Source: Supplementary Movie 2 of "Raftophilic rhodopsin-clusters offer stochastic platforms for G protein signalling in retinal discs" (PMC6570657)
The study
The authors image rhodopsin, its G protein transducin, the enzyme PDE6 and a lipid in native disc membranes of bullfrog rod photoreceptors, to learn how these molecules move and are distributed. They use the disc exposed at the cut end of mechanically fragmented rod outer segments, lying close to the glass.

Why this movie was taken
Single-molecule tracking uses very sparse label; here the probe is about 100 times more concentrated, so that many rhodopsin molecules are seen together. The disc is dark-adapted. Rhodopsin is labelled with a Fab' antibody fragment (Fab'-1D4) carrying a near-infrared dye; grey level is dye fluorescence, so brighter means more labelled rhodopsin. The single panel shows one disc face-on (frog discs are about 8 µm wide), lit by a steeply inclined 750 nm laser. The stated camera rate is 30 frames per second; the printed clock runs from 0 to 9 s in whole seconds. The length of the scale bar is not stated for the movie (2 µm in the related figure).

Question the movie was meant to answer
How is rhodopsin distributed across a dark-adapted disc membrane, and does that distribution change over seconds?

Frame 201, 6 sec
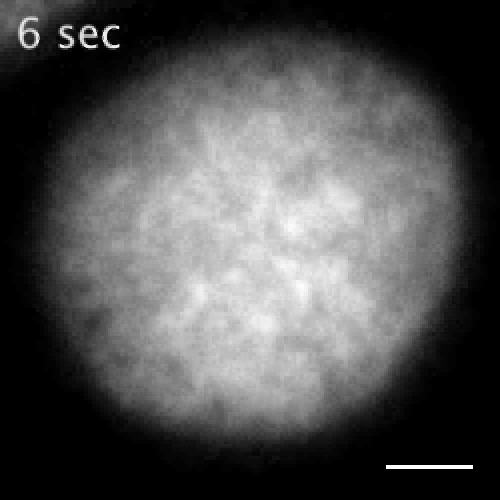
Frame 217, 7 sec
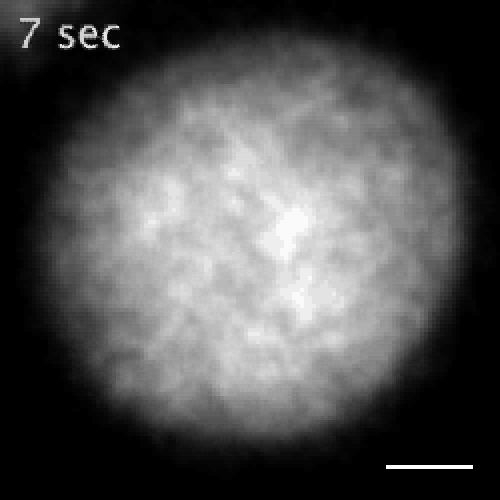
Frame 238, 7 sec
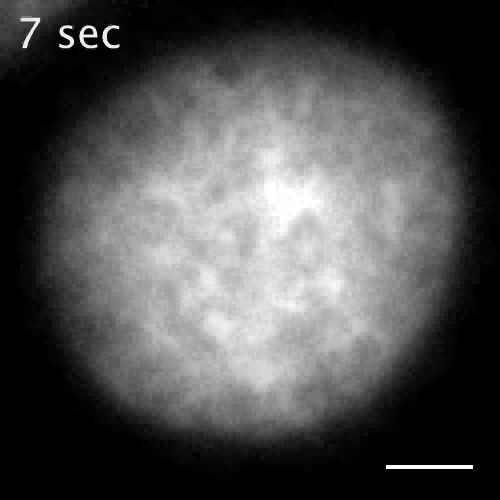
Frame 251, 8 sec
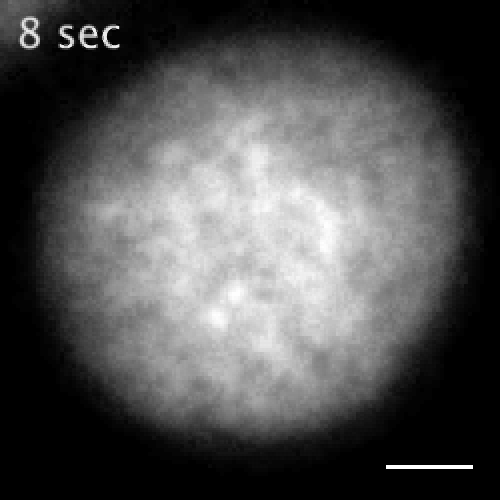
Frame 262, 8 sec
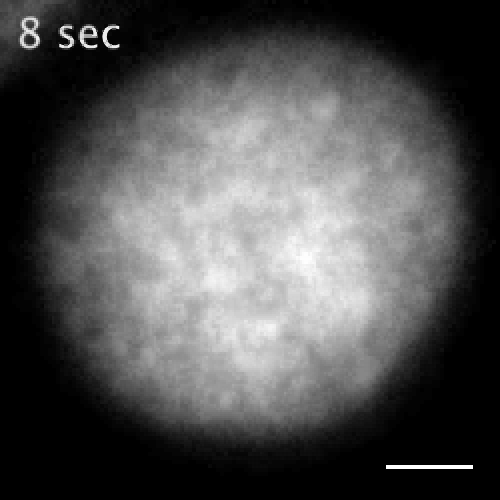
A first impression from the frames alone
One rhodopsin enrichment stays within well under a micrometre for about 1.5 s. Seen: a bright patch is near this place at 205, 213, 217, 222, 230, 238 and 247, most compact and brightest at 230 (about 1 µm), then becomes an arc at 251. This extends the roughly 1 s lifetime in the notes. It changes shape, so it is not a rigid raft. Known: a lone 1 µm excess should fade in a few tenths of a second. Inference: receptors were replenished there by a broader slow excess, weak association, a lipid domain or a local membrane bulge. It is the longest-lived cluster noticed.

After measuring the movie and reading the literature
A 1.4-second rhodopsin bright spot needs only diffusion
A bright patch of labelled rhodopsin near the centre of one frog rod disc stays above average for about 1.4 seconds, but it wanders and refills, and simulated discs of freely diffusing molecules show an equally long-lived patch about half the time.

The tests that would settle the cause, namely raw data, a uniform membrane dye and bleaching of the patch, cannot be run on this movie. What follows concerns one patch on one disc.

Rhodopsin is a receptor that drifts within the flat disc membranes of rod cells. The first reader saw one bright patch hold its place for about 1.5 s in a dark-adapted frog disc. The paper gives solitary clusters a lifetime of 0.13 s, so such persistence might have meant that something holds receptors together.

The patch is there. After correction for bleaching and the disc's fixed brightness, the site stays above one standard deviation for 40-41 frames, about 1.35 s, across two compression keyframes. It is not one steady cluster. An excess first sits up to 1 µm lower, moves in, shrinks around frames 220-226, regrows to about 2 µm² by 236, then slides away. Only about 0.8 s is tightly in place. At its brightest, up to 41% of local pixels are clipped. It is not the longest-lived: another site lasts 68 frames.

Does it need more than diffusion? A small isolated excess should fade in a few tenths of a second, but broad ones fade slowly: components of 2.5-4 µm still correlate 0.38 after 0.4 s. Finer components decay with diffusion coefficients of 0.26-0.38 µm²/s, close to the paper's 0.34. Simulated non-interacting molecules gave a central patch at least as long-lived in 30 of 60 open discs. Diffusing random fields matched to the movie's own spectrum did so in 53 of 90. The reader's idea of refilling by a broader slow excess is therefore supported. Association, a lipid domain or a bulge is not needed, but none is excluded.

Several results limit this. A fixed patch added to simulations was reliably detected only at +20%, not at +10%; at a place chosen beforehand, a typical longest run is only 23.5 frames. The broadest components do not decay like diffusion. Adding lobes, as frog discs have, changed little. The lipid of Movie 3 sits at the rim and cannot serve as control. Transducin in Movie 5 shows patches of similar duration.

Elsewhere, the disc is not fully explained. Near the lower margin a 1.5-s average reaches 3.05 SD, matched by 0 of 81 and 0 of 90 simulations. The disc edge there shifts by about 0.08 µm at the same time, so motion or uneven light may be responsible.

The patch is thus real but ordinary, partly foreshadowed by the paper's 1-s kymograph; Fig. 4 has no time axis and adds nothing on persistence.

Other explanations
(1) Incisure lobules trapping receptors, about 12%. For: frog discs are cut into petals that retard diffusion; the supplement says some lobules form closed spaces of about 1 µm². A lobed simulation gave runs >=41 frames in 13 of 21, not distinguishable from open discs. Against: the site is at 0.25 of the disc radius, where modelled incisures reaching 75% of the radius barely extend, and the patch moves through it. Actual incisures are not visible here.
(2) Weak attraction or receptor-cluster raft, about 11%. For: it is the authors' model. Against: their solitary cluster lifetime is 0.13 s (Fig. 3f), and this site shows no excess over passive diffusion.
(3) Membrane bulge, focus or uneven light, about 6%. For: the area is also bright in the mean of the other frames, and D at 4-8 µm is too fast. Against: the constant part was divided out. A transient bulge is untested.
(4) Codec or display artefact alone, about 1%. The patch survives two keyframes; clipping makes it look more solid.

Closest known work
Nearest: PMC6570657 (source, opened): same data; transient clusters, sub-second overall and 0.13 s when solitary. Left as new: only that one composite patch lasts about 1.35 s, and that passive diffusion suffices for it.
PMC2736152 (opened, passages): rhodopsin diffuses at about 0.4 µm²/s in amphibian discs after correction for lobes. Same dynamics; bulk microspectrophotometry, no patches.
PMC4619631 (opened, passages): rhodopsin nanodomains in Xenopus discs by AFM. Static and nanoscale.
PMC11217499 (not opened, abstract): false clustering from membrane topography; similar caution, other cells.
PMC3528627 (not opened, abstract): viscosity differences can concentrate diffusing proteins; theory.

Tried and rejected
Compression carry-over: rejected, two keyframes crossed. Purely static profile: rejected. 'Longest-lived in the movie': rejected. Alternative scale: no change in the real run lengths. Single-state diffusion at 0.36 µm²/s also gives long runs. Lobed disc: not distinguishable. Spectrum mismatch as the reason for the result: rejected for this site by matched fields. Fixed added patches as positive control: found reliably only at +20%. Absolute contrast not interpreted because grey levels are clipped.

